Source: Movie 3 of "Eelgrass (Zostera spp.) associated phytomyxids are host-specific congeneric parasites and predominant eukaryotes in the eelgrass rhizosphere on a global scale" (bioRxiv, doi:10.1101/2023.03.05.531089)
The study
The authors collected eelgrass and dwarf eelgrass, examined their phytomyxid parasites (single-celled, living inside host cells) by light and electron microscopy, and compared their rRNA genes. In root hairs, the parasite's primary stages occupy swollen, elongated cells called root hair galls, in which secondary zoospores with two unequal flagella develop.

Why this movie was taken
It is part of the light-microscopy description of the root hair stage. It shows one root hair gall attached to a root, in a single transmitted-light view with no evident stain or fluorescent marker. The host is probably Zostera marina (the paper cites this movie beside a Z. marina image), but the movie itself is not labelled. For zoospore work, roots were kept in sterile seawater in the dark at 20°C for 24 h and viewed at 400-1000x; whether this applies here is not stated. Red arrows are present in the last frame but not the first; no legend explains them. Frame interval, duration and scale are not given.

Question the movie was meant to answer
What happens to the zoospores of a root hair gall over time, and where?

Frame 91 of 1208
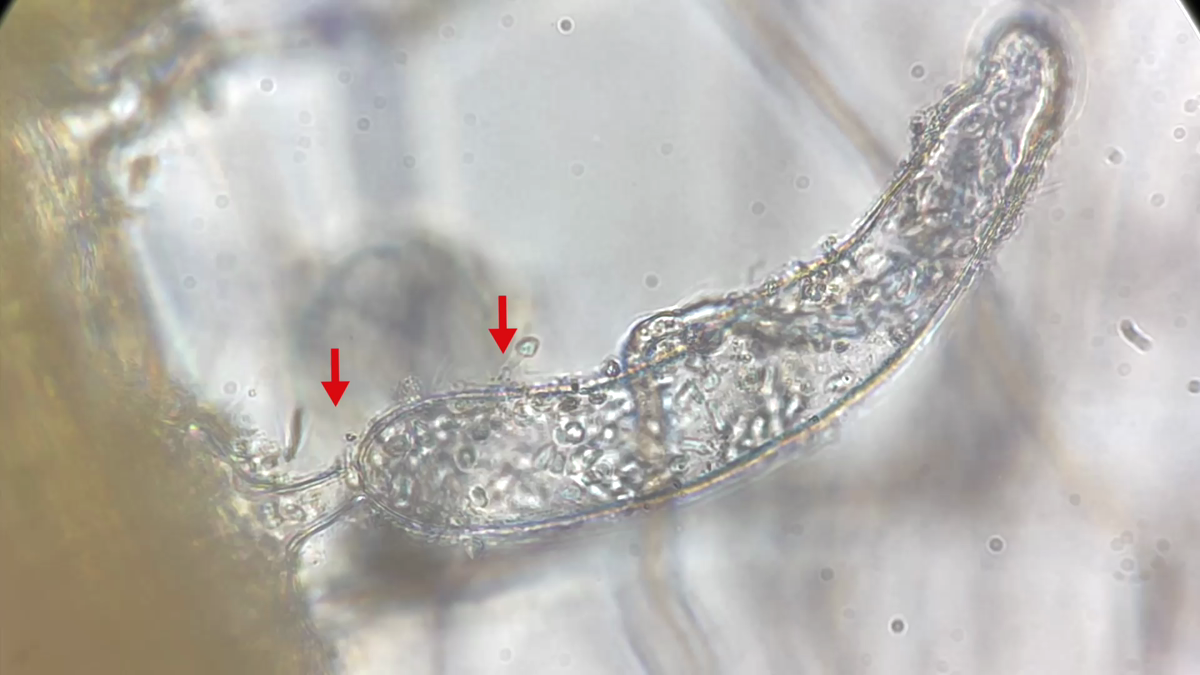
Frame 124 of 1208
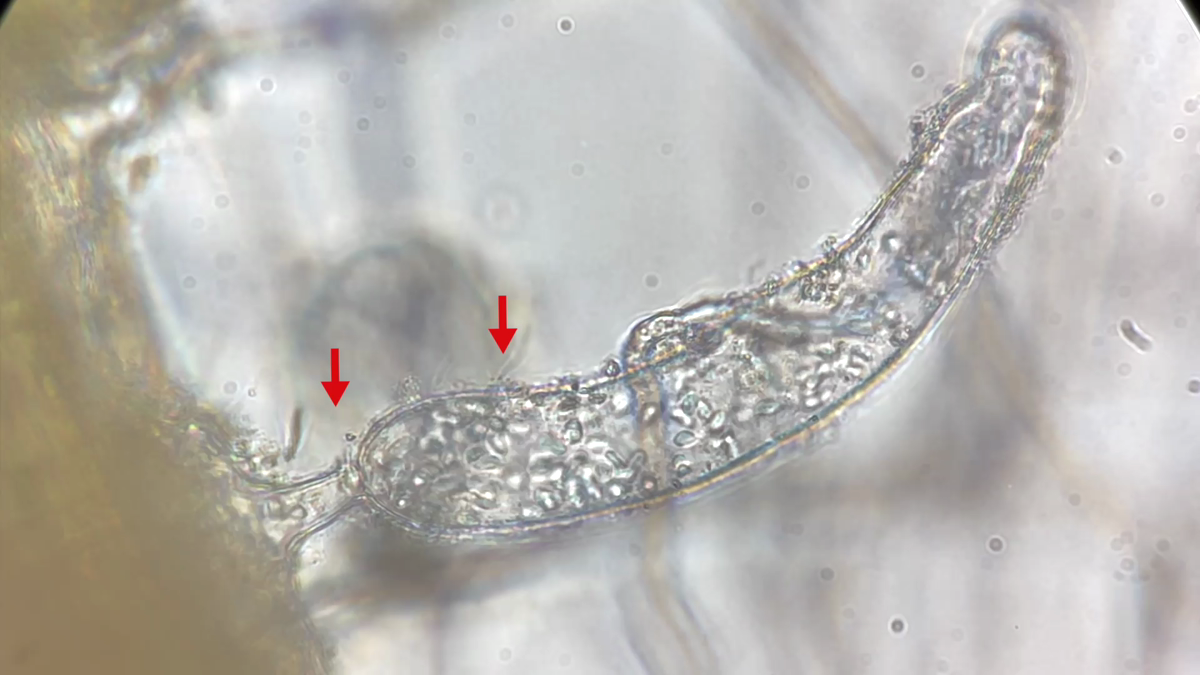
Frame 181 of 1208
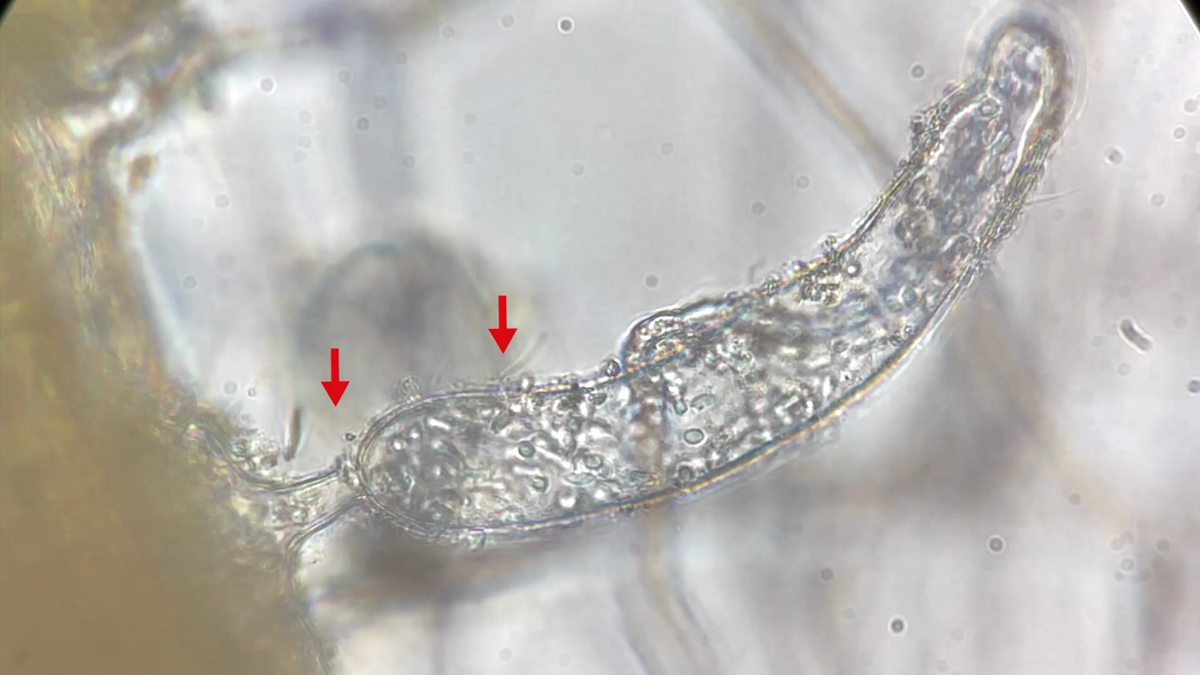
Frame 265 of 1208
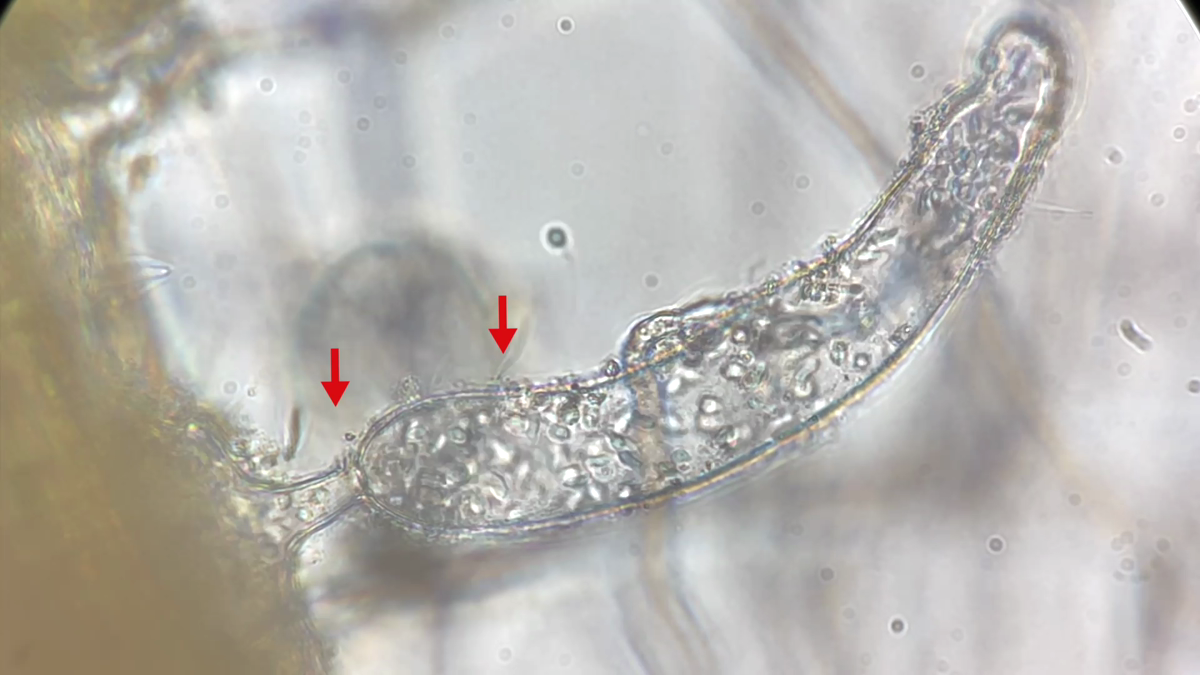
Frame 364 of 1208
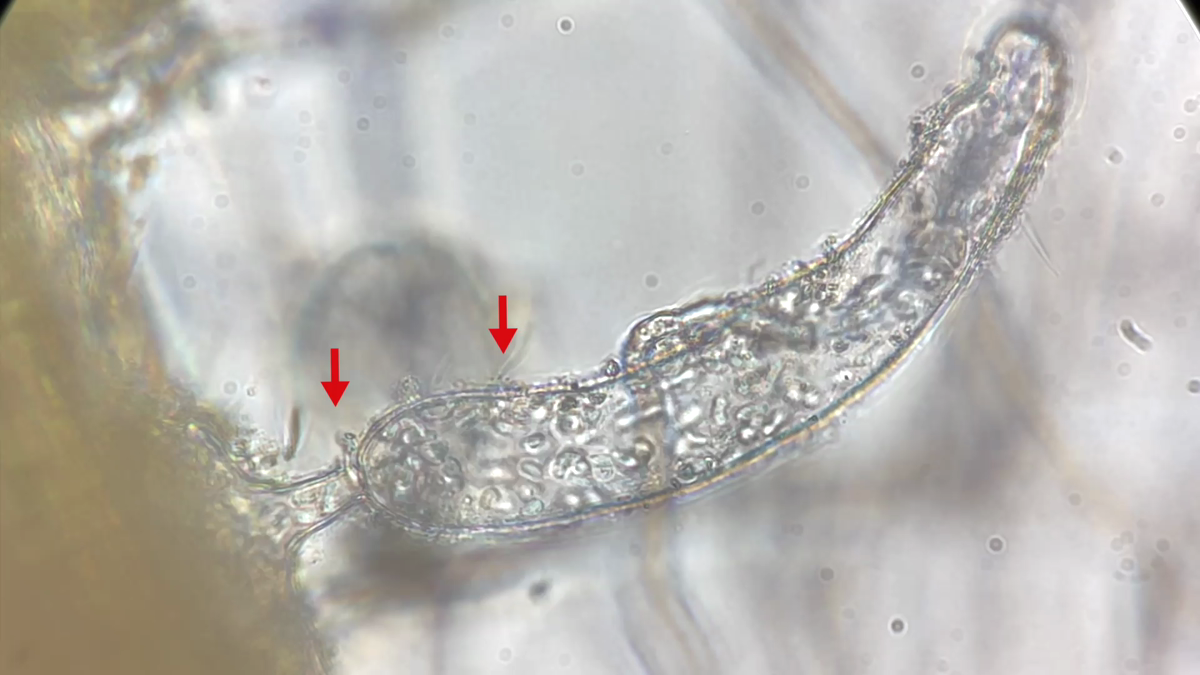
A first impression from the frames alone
The same few fixed exits are used repeatedly, one cell at a time, and all lie in the basal part. Seen: about twenty cells come away from three places that do not shift along the wall. The distal arm is full of moving zoospores but showed no exit in the focal plane. Inference: openings are discrete and perhaps prepared, by parasite lysis, sporangial attachment or host wall damage, and are not made afresh by each cell. A basal bias would place them close to the root surface.

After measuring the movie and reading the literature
Parasite cells leave root hair through fixed points
In one infected eelgrass root hair, swimming parasite cells slowly squeeze out at a few fixed points that are used again and again; most of these points lie toward the root but at least one is far out on the arm, so not all exits are near the root.

What could not be tested comes first. Whether exits cluster toward the root needs many galls in three dimensions, and how the holes form needs galls before and after release. Here there is one gall, one focal plane, and release already under way. No other movie shows a releasing gall; Movie 4 gave no events, but few cells move there.

A root hair of eelgrass, swollen into a gall and packed with swimming parasite zoospores, is losing them through its wall. The first reader proposed that they leave one at a time by three fixed exits, all near the root. The fixed exits are real; the rest needs correcting.

I corrected drift, unrolled the strip of water just outside the wall, and plotted change against time. Passing swimmers appear as brief scattered streaks. Emerging cells differ: a bump grows outward over many frames, then leaves suddenly. At the three named places, onsets repeat within 3 px (5 entries), 5 px (4) and 6 px (4). All 27 detector entries, unselected, are also more clustered than chance, although fixed debris contributes to that.

The map shows exits the reader missed. On the upper wall, about 84% of the way to the tip, one cell protrudes from about frame 376 and is gone by 478; another protrudes from about 1000 and is free by 1090. Nearer the tip, cells come away near frames 136 and 430-442, though that wall is defocused. A weak site lies at 29% on the lower wall. So 'all basal' is refuted. A milder basal excess is not: 5 of 7 candidate sites lie in the basal half, which has 49% of the outline (p = 0.22), and the poorer focus of the distal walls could hide exits there. Nor is release strictly single file: in one episode two bodies grow side by side from frame 784 and part near 940.

The simplest explanation is a set of small persistent holes. The paper already says that zoospores leave 'through small apertures in the gall's cell wall', citing this movie, and Fig. 2C shows two round holes by SEM, one by the neck and one far up the flank. In the passages read it does not describe re-use, slow emergence or placement. Holes are inferred here, not resolved; parasite lysis, a prepared pore and handling damage remain open.

Neck-corner cells may come from the stalk, as they seem to pass outside the gall's curved end wall; this is inference from a flat projection. Searches found no map of such exits. The core finding is in the paper; what remains is a modest refinement in one gall.

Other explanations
1. All exits basal (first reader): under 5%; 2 clear distal departures speak against it.
2. Exits commoner toward the root, though not confined to it: about 35%. For: 5 of 7 sites, 15 of 20 entries in the basal half. Against: p = 0.22 for sites, and the distal walls are less well focused, which would hide distal exits. Needs many galls in 3D; cannot be run here.
3. Free swimmers touching sticky spots: about 10%. For: debris on the wall, defocus at s 920. Against: protrusions grow out from the wall over many frames; passing cells give brief scattered streaks.
4. A new hole for each cell: about 3%; against it, onsets repeat within 3-6 px at the three named places. At s 920 onsets spread over 16 px, so a single hole is not shown there.
5. Handling tears as the origin of some holes: about 25%, untested. For: roots were sonicated for staining work. Against: SEM holes look round and smooth.
6. The neck-corner exit drains the stalk and not the gall body: about 50%. For: the curved gall-end wall looks continuous and zoospores are visible in the neck. Against: flat projection, no cell-by-cell tracking.

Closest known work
Nearest, opened: the source preprint 10.1101/2023.03.05.531089 (no PMC id). Same gall type and same movie; it reports small apertures used for release, with SEM. Left as new: re-use of the same points, two-body release, slow emergence, and a distal exit, in one gall.
PMC9543377, Hillenburgia radicalis (opened, passages): zoosporangia in enlarged root hairs; passages found describe no wall exits.
PMC5673062, Maullinia braseltonii (opened, passages): related phagomyxid of kelp; passages found describe no exit pores.
PMC7596292 and PMC9751365, Plasmodiophora brassicae (search results only, not opened): possible analogue, unchecked.
From memory, untested: plasmodiophorid zoosporangia are described as discharging through exit pores or tubes. Searches gave no open paper mapping exits on a root hair gall; Elliott et al. 2019 did not come up.

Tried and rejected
Rejected as exits: pivoting rod at s about 1195; detector entries at s about 133, 355, 364, 370, 487, 592 and 748, treated as attached material, brief contacts or focus drift, not each checked by eye; stalk and root-end entries at s about 36 and 2023-2056. First clustering test rejected because one entry was typed twice; rerun in a check. 'Basal bias refuted' was itself rejected after the count in a check: only 'all basal' is refuted. Automatic exit counting was not trusted: it split and merged events and missed s 1730. No rate in seconds, as the frame interval is unknown.

